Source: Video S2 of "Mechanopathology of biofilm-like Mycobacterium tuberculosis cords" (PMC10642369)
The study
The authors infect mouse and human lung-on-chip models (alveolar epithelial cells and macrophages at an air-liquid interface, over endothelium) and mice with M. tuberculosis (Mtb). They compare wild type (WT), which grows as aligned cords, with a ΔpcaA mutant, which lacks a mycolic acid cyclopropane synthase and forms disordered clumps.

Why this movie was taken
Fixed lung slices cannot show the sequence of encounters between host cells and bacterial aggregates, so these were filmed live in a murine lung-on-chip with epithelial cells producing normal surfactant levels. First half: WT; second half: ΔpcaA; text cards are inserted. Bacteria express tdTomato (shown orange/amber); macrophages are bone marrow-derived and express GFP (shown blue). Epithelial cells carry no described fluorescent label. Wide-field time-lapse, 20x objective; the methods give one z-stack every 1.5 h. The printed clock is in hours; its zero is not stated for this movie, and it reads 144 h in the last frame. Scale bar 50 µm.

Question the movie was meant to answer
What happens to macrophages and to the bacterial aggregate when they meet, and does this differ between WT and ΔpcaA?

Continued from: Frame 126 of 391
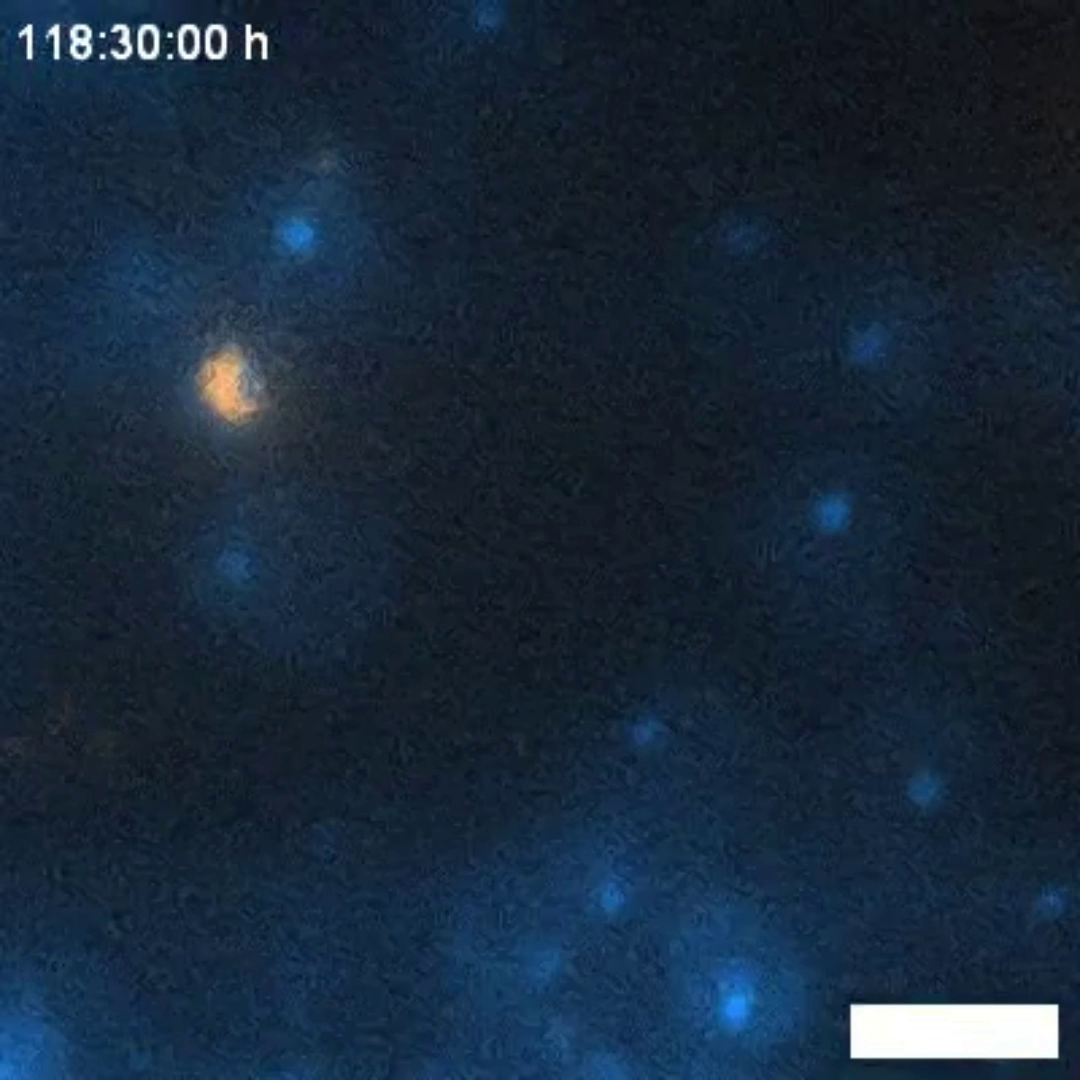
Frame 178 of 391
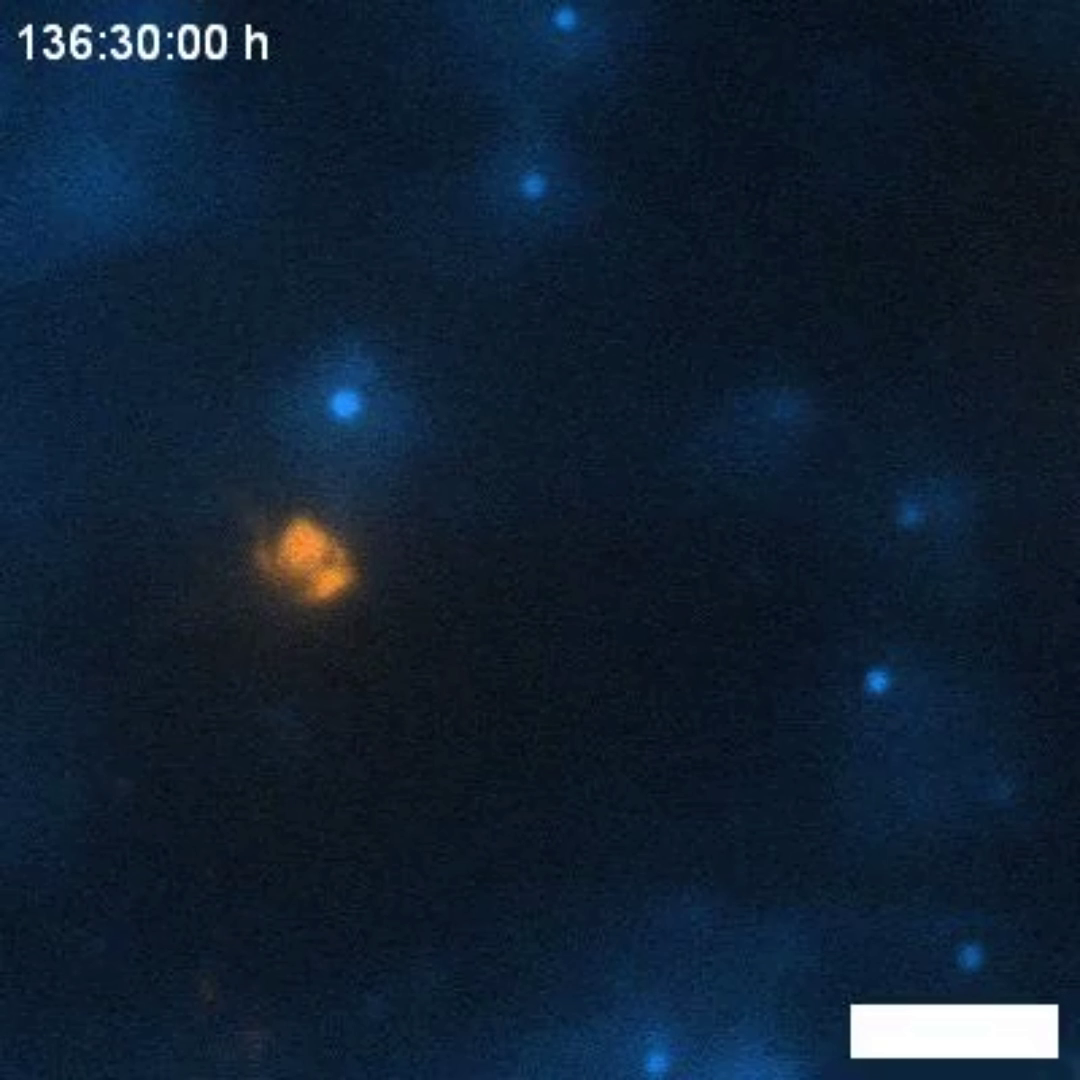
The WT-associated macrophage loses its GFP between 130.5 and 132 h, the best evidence so far for cord-associated killing. Until then it is active, extending a process at 123 h and another at 127.5 and 129 h, then rounding up around a bacterial body about 18 by 14 µm. At 132 h the GFP over the bacteria is gone while the rounded bacterial outline is unchanged; by 133.5 h the bacteria bulge beyond it. Sudden membrane rupture, followed by release of bacteria the cell had confined, fits this order. A macrophage crawling away would more likely have disturbed the mass as it left, though sampling every 1.5 h cannot exclude it. Death came only after more than 30 h of association.

Neighbours then meet the exposed bacteria. At 133.5 h one macrophage spreads until its GFP reaches the bacterial edge, then draws back by 135 h with its GFP intact, so brief contact is not immediately lethal. On the other side, GFP that lies close to the aggregate at 133.5 h, together with its spot at a pore, is almost gone by 135 h, through death, departure or defocus. The bacteria stay one irregular mass, about 21 by 14 µm by 136.5 h.

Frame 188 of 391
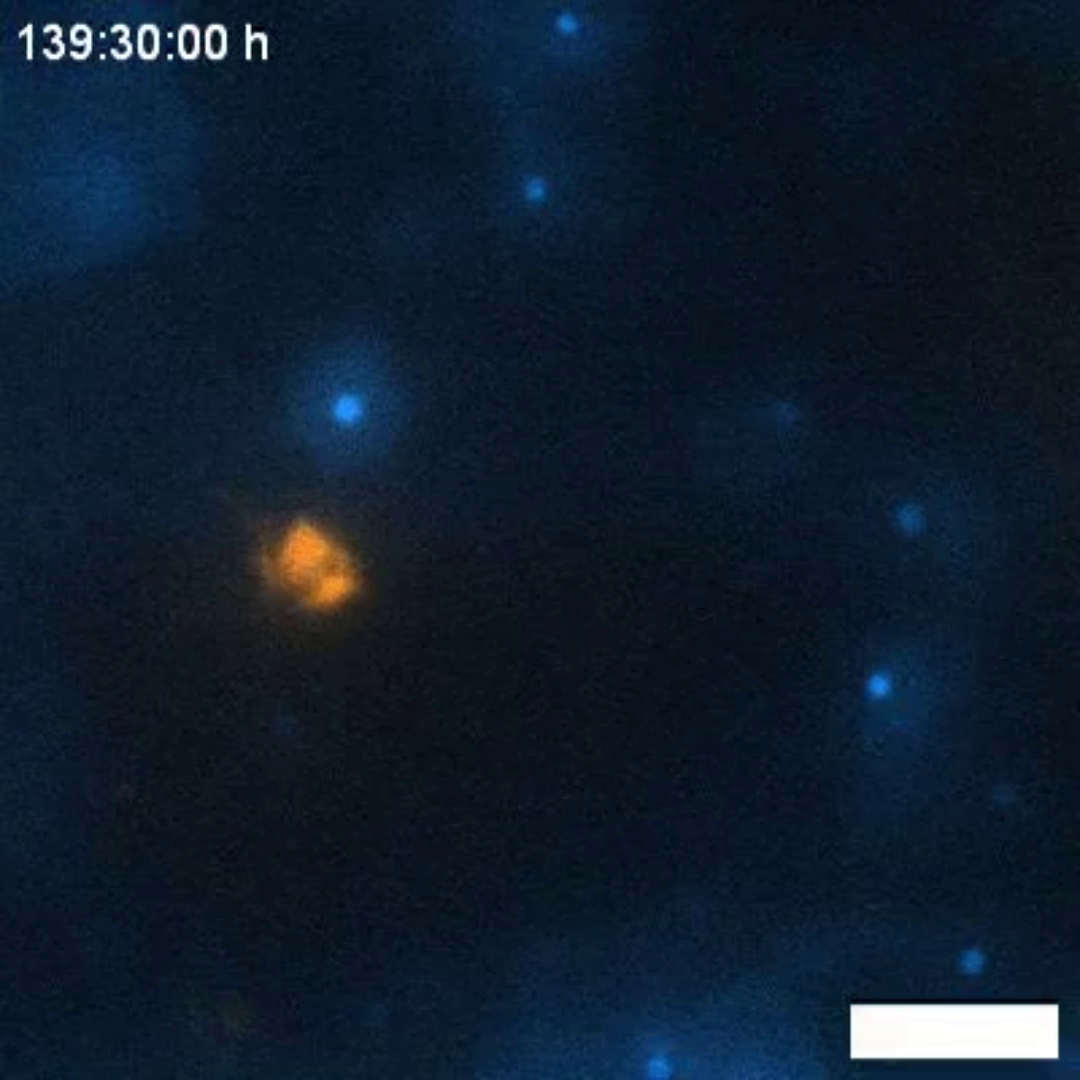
The WT bacteria remain a cohesive mass after losing their macrophage, and no GFP-positive cell returns to them in this interval. The aggregate keeps the same lobes from 136.5 to 139.5 h while its area rises by under a tenth, so the earlier spreading was not the start of dispersal, and the bacteria probably keep growing slowly. Attachments between the waxy envelopes probably hold the mass together. More than 7 h have passed since the host lost its GFP, which makes a brief focus lapse unlikely and fits lysis, but cannot rule out that the macrophage crawled away.

The nearest macrophage keeps its GFP and draws into a rounder shape, apparently about 10 µm from the bacteria. It had reached their edge at 133.5 h, so it has survived 6 h after a brief touch. If contact kills, it probably needs longer exposure, a tighter hold or uptake. Farther away, another macrophage gathers from a broad patch into a narrower body, while GFP in a third becomes more diffuse. These uninfected-looking cells are still reshaping, with no new encounter.

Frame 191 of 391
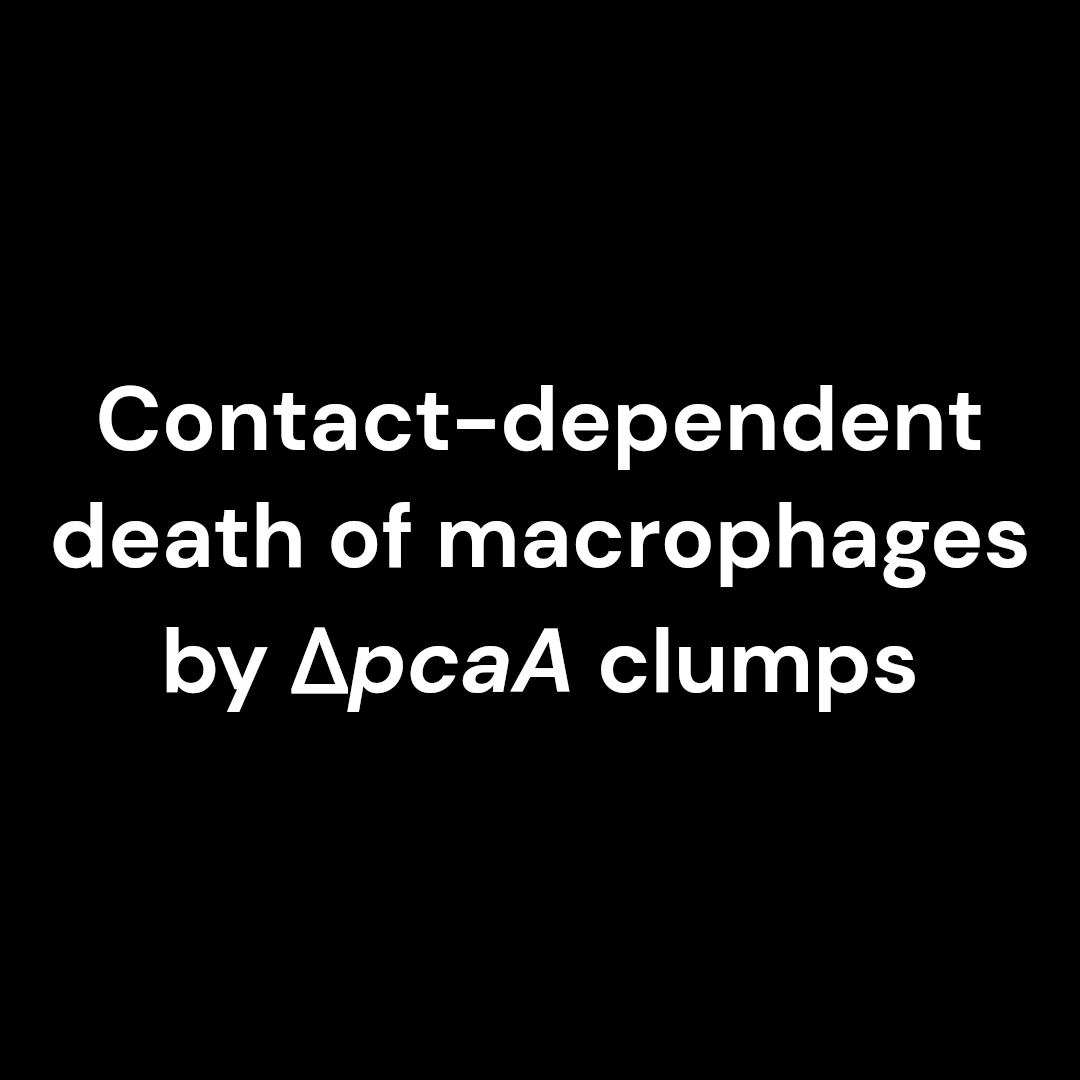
The WT record ends at 139.5 h with no further change: the bacteria persist as a mass without a visible host cell, and the nearest macrophage keeps its GFP. This half therefore gives one probable death after more than a day of association and a second loss close by, too few to set a rate or exclude departure.

The ΔpcaA card states that disordered clumps also kill macrophages on contact, though no mutant bacteria are visible yet. If so, killing would not need the ordered cord. That is plausible, because losing PcaA alters the cyclopropane rings of mycolic acids but should leave ESX-1, a main membrane-damaging system, in place. Altered envelope lipids could still change how strongly macrophages respond: trehalose dimycolate from a pcaA mutant was less inflammatory in other work [PMC2147073]. The architecture may instead matter for what follows contact: a loosely packed clump might break up or be taken up in pieces, whereas the WT aggregate stayed together after losing its cell.

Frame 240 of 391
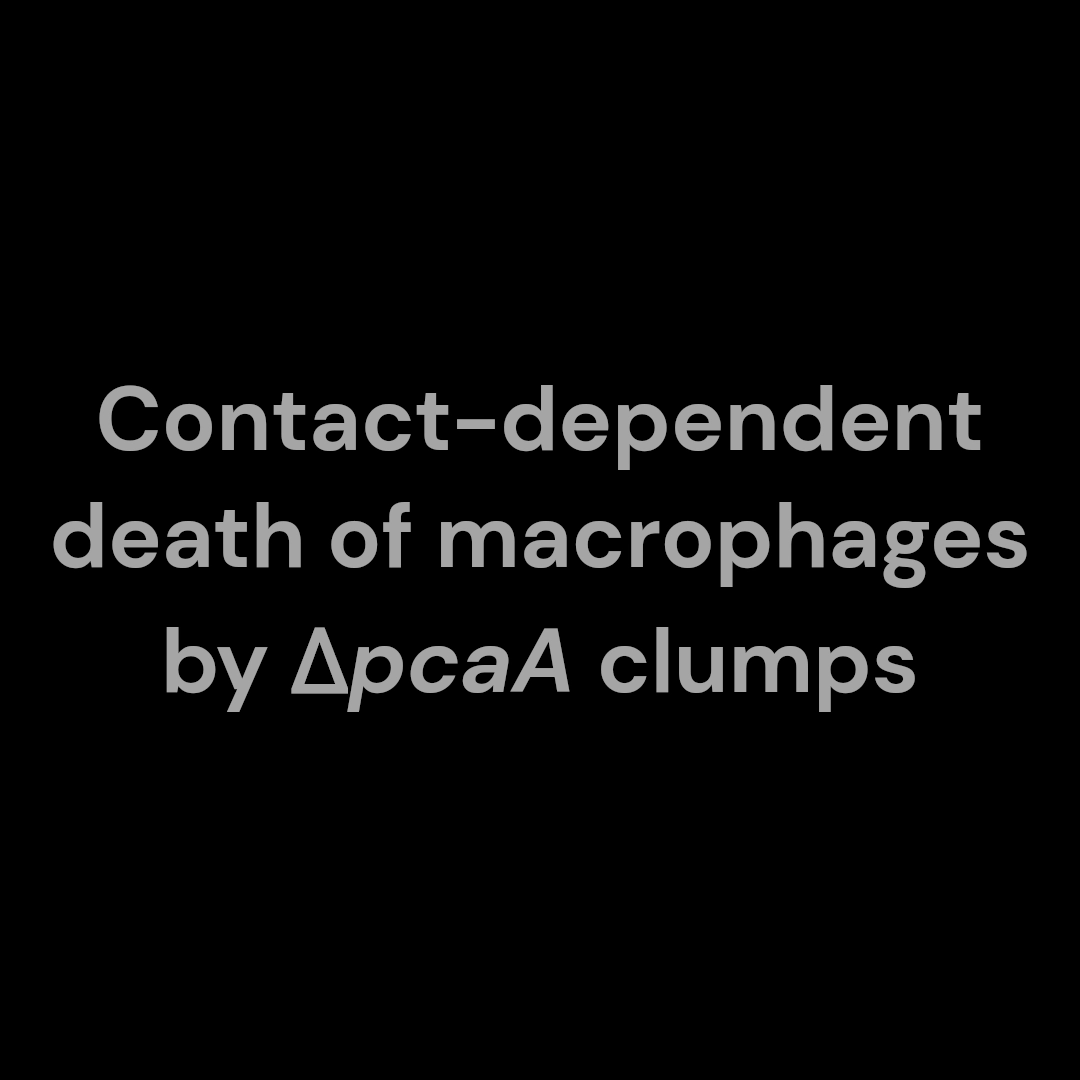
Neither ΔpcaA bacteria nor macrophages have come into view: the card is only beginning to fade, so this interval adds no evidence about killing by clumps.

When the clumps appear, bacterial number will need to be separated from bacterial arrangement. In cultured human macrophages, aggregated Mtb kills more efficiently than a similar number of single bacilli, and bacteria growing in dead cells can kill the macrophages that next engulf them. A ΔpcaA clump that delivers many bacilli at once might therefore kill without being ordered, probably through combined membrane damage at one site. The most useful comparison with WT will be the delay between contact and GFP loss, relative to aggregate size, and whether new macrophages then visit the remaining bacteria. With probably one filmed aggregate per strain, similar outcomes would show that order is not strictly required, but could not show equal killing rates.

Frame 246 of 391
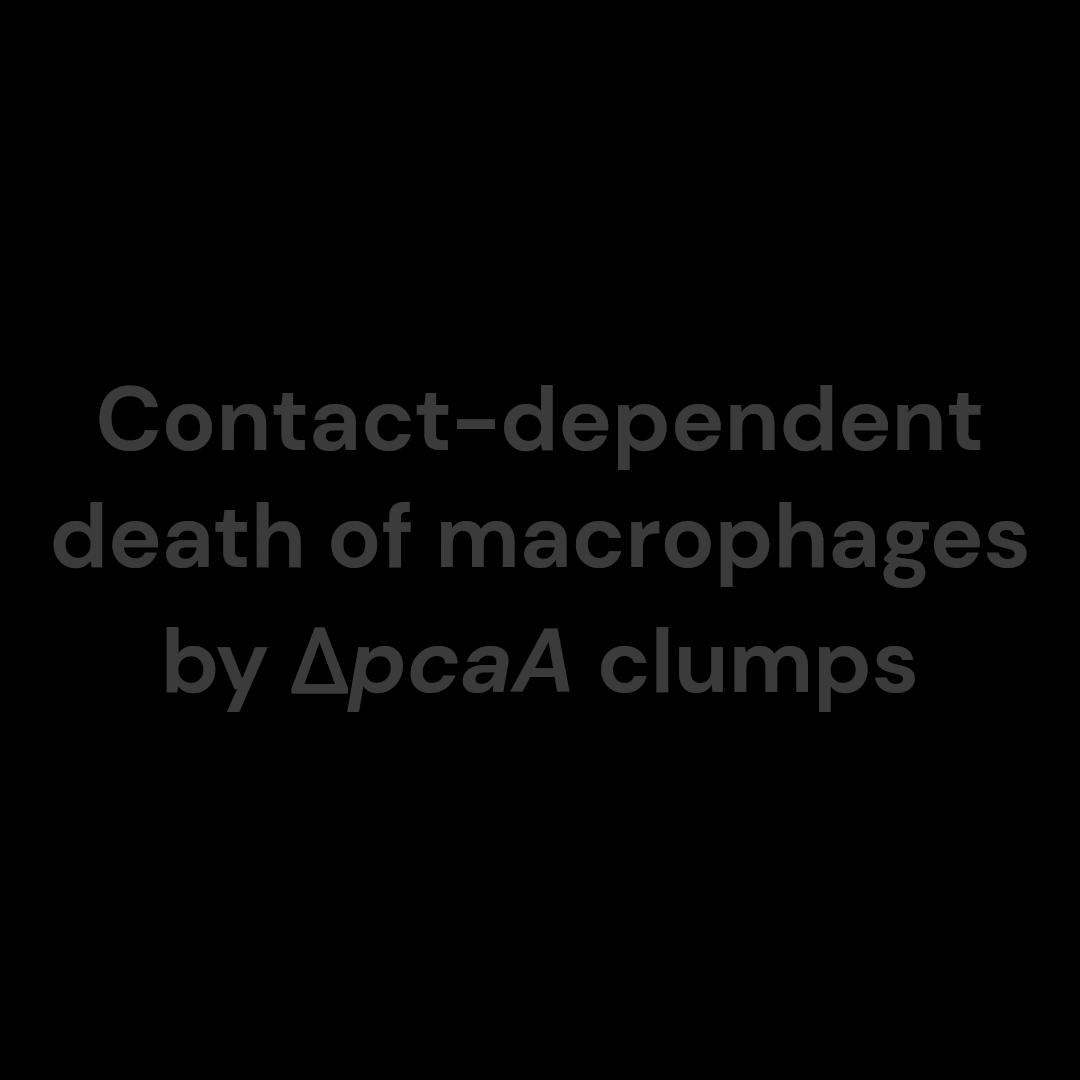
Neither ΔpcaA bacteria nor macrophages are visible yet, because the card is still fading, so killing by clumps remains untested.

Surfactant is one more influence on the coming encounter. In earlier lung-on-chip work, normal surfactant slowed Mtb growth, probably by stripping virulence-associated lipids and proteins from the bacterial surface. Both strains here meet epithelium with normal surfactant, so its absence cannot explain a death in either half. Surfactant should mainly reach bacilli on the outside of an aggregate, and a loose clump might expose more of them than a tightly packed cord, although that is a guess. If a macrophage still loses GFP after touching a ΔpcaA clump, the mutant would have kept enough membrane-damaging activity to kill despite both its altered envelope and the surfactant.

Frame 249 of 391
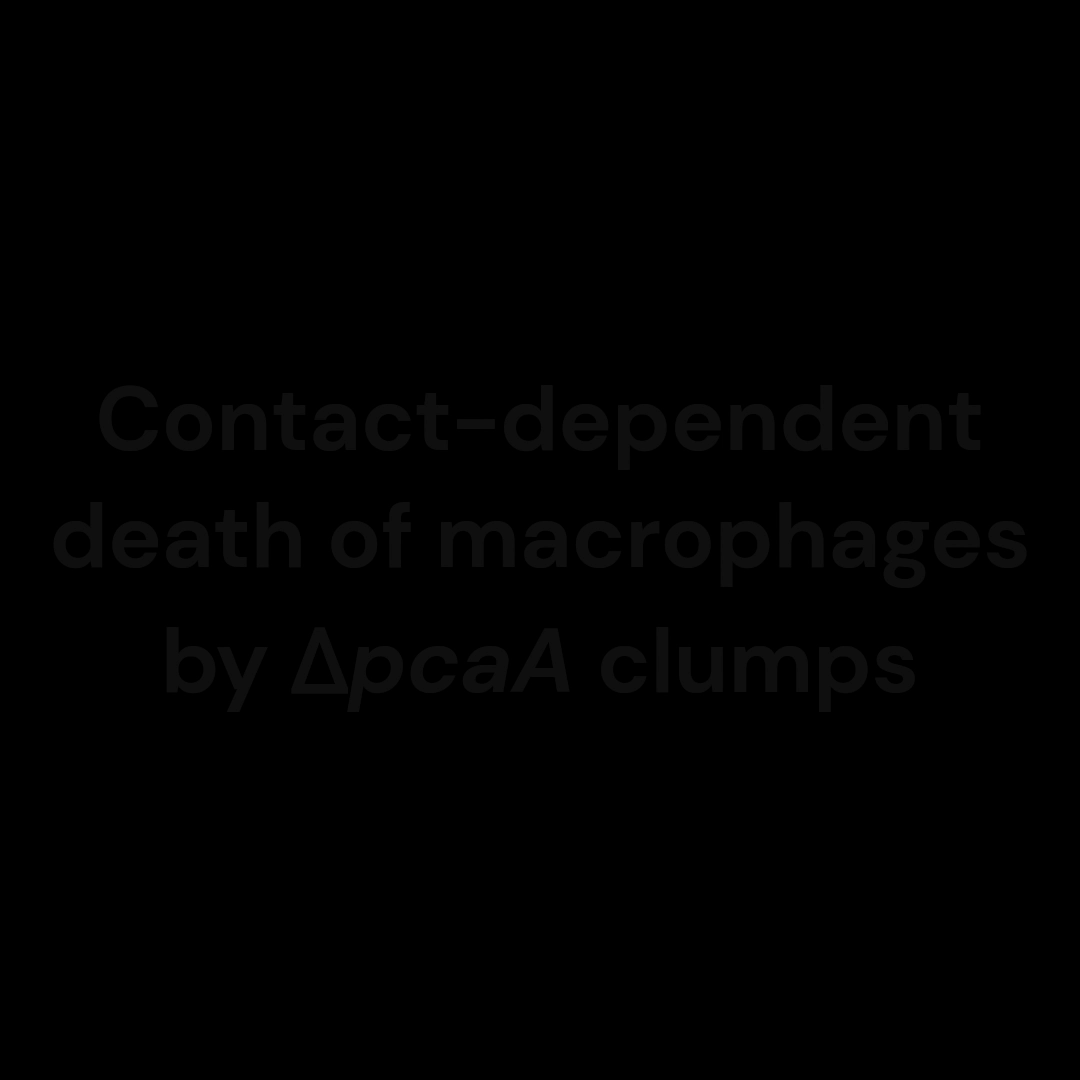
Neither ΔpcaA bacteria nor macrophages have appeared, because the card has almost faded out, so this interval adds no evidence about killing by clumps.

How GFP disappears may hint at the kind of death. A macrophage dying by necrosis loses cytosolic GFP as its membrane ruptures, whereas an apoptotic cell usually shrinks and breaks into GFP-retaining bodies before they leak or are eaten by neighbours, as known from other work. Virulent Mtb tends to push macrophages toward necrosis, which releases bacteria instead of keeping them enclosed. In the WT half, GFP vanished without visible fragments, which fits necrosis better, although 1.5 h sampling could miss a brief apoptotic stage and departure was not excluded. If a ΔpcaA-associated macrophage loses GFP in the same way, the mutant probably still causes lytic death. Without a membrane-integrity dye, this would remain an inference.

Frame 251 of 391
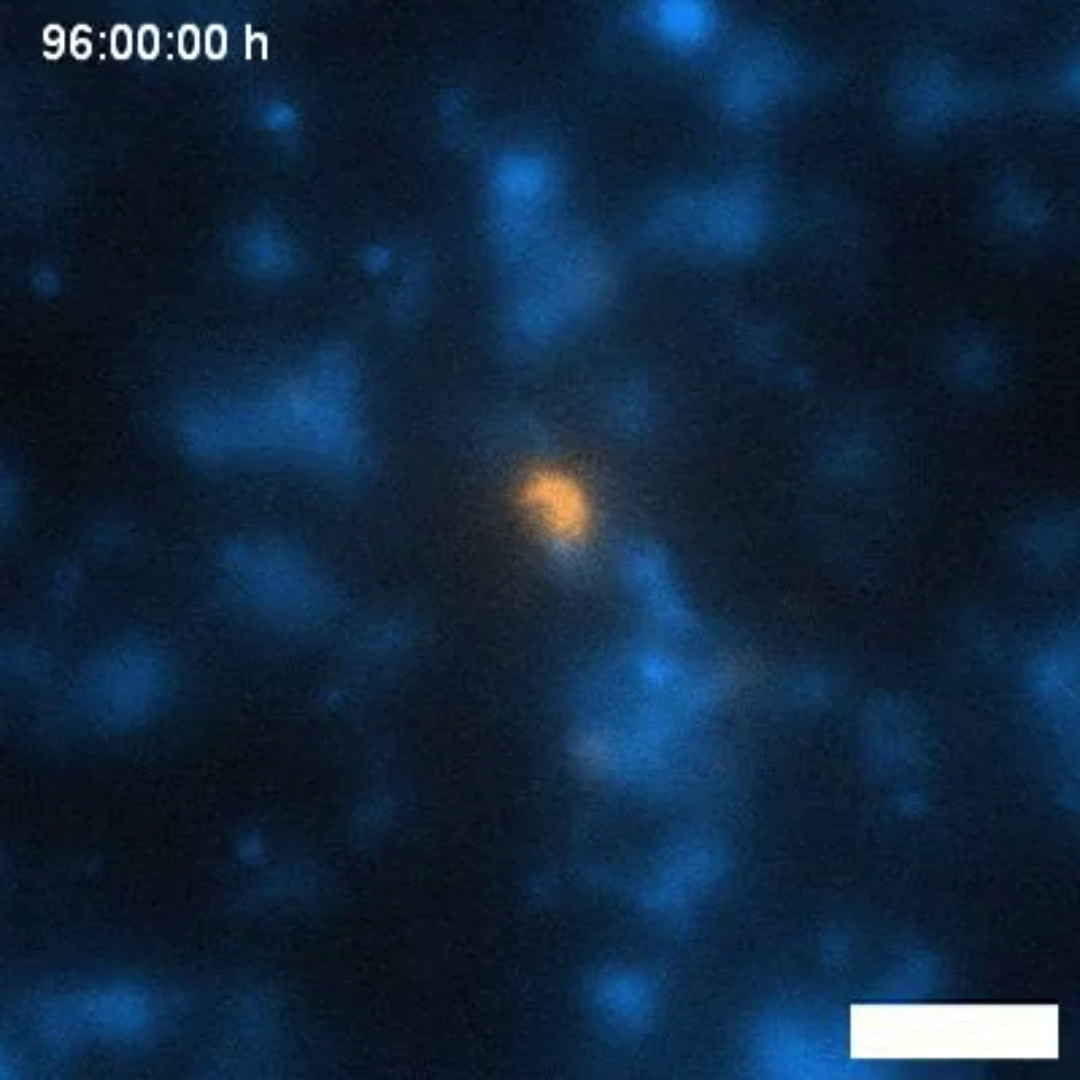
At 96 h the ΔpcaA bacteria already form a compact, bean-shaped mass about 20 by 13 µm, with nearly three times the area of the WT aggregate at the same clock time. Loss of PcaA has therefore not prevented cohesion here, although the blurred tdTomato signal cannot show whether the bacilli inside are disordered. The unequal starting sizes mean that any difference in the timing of death could reflect bacterial load as well as architecture.

Weak GFP overlaps one edge of the clump, so a dim host cell may already be in contact, partly hidden by bacteria. The nearest clear macrophage points a narrow extension toward the clump, leaving an apparent gap of about 10 µm. It may be approaching, but one time point gives no direction. Faint tdTomato patches at this cell's margins are probably small or out-of-focus bacterial groups, so it may not be uninfected. Its later contact and GFP retention will be the first test of mutant killing.

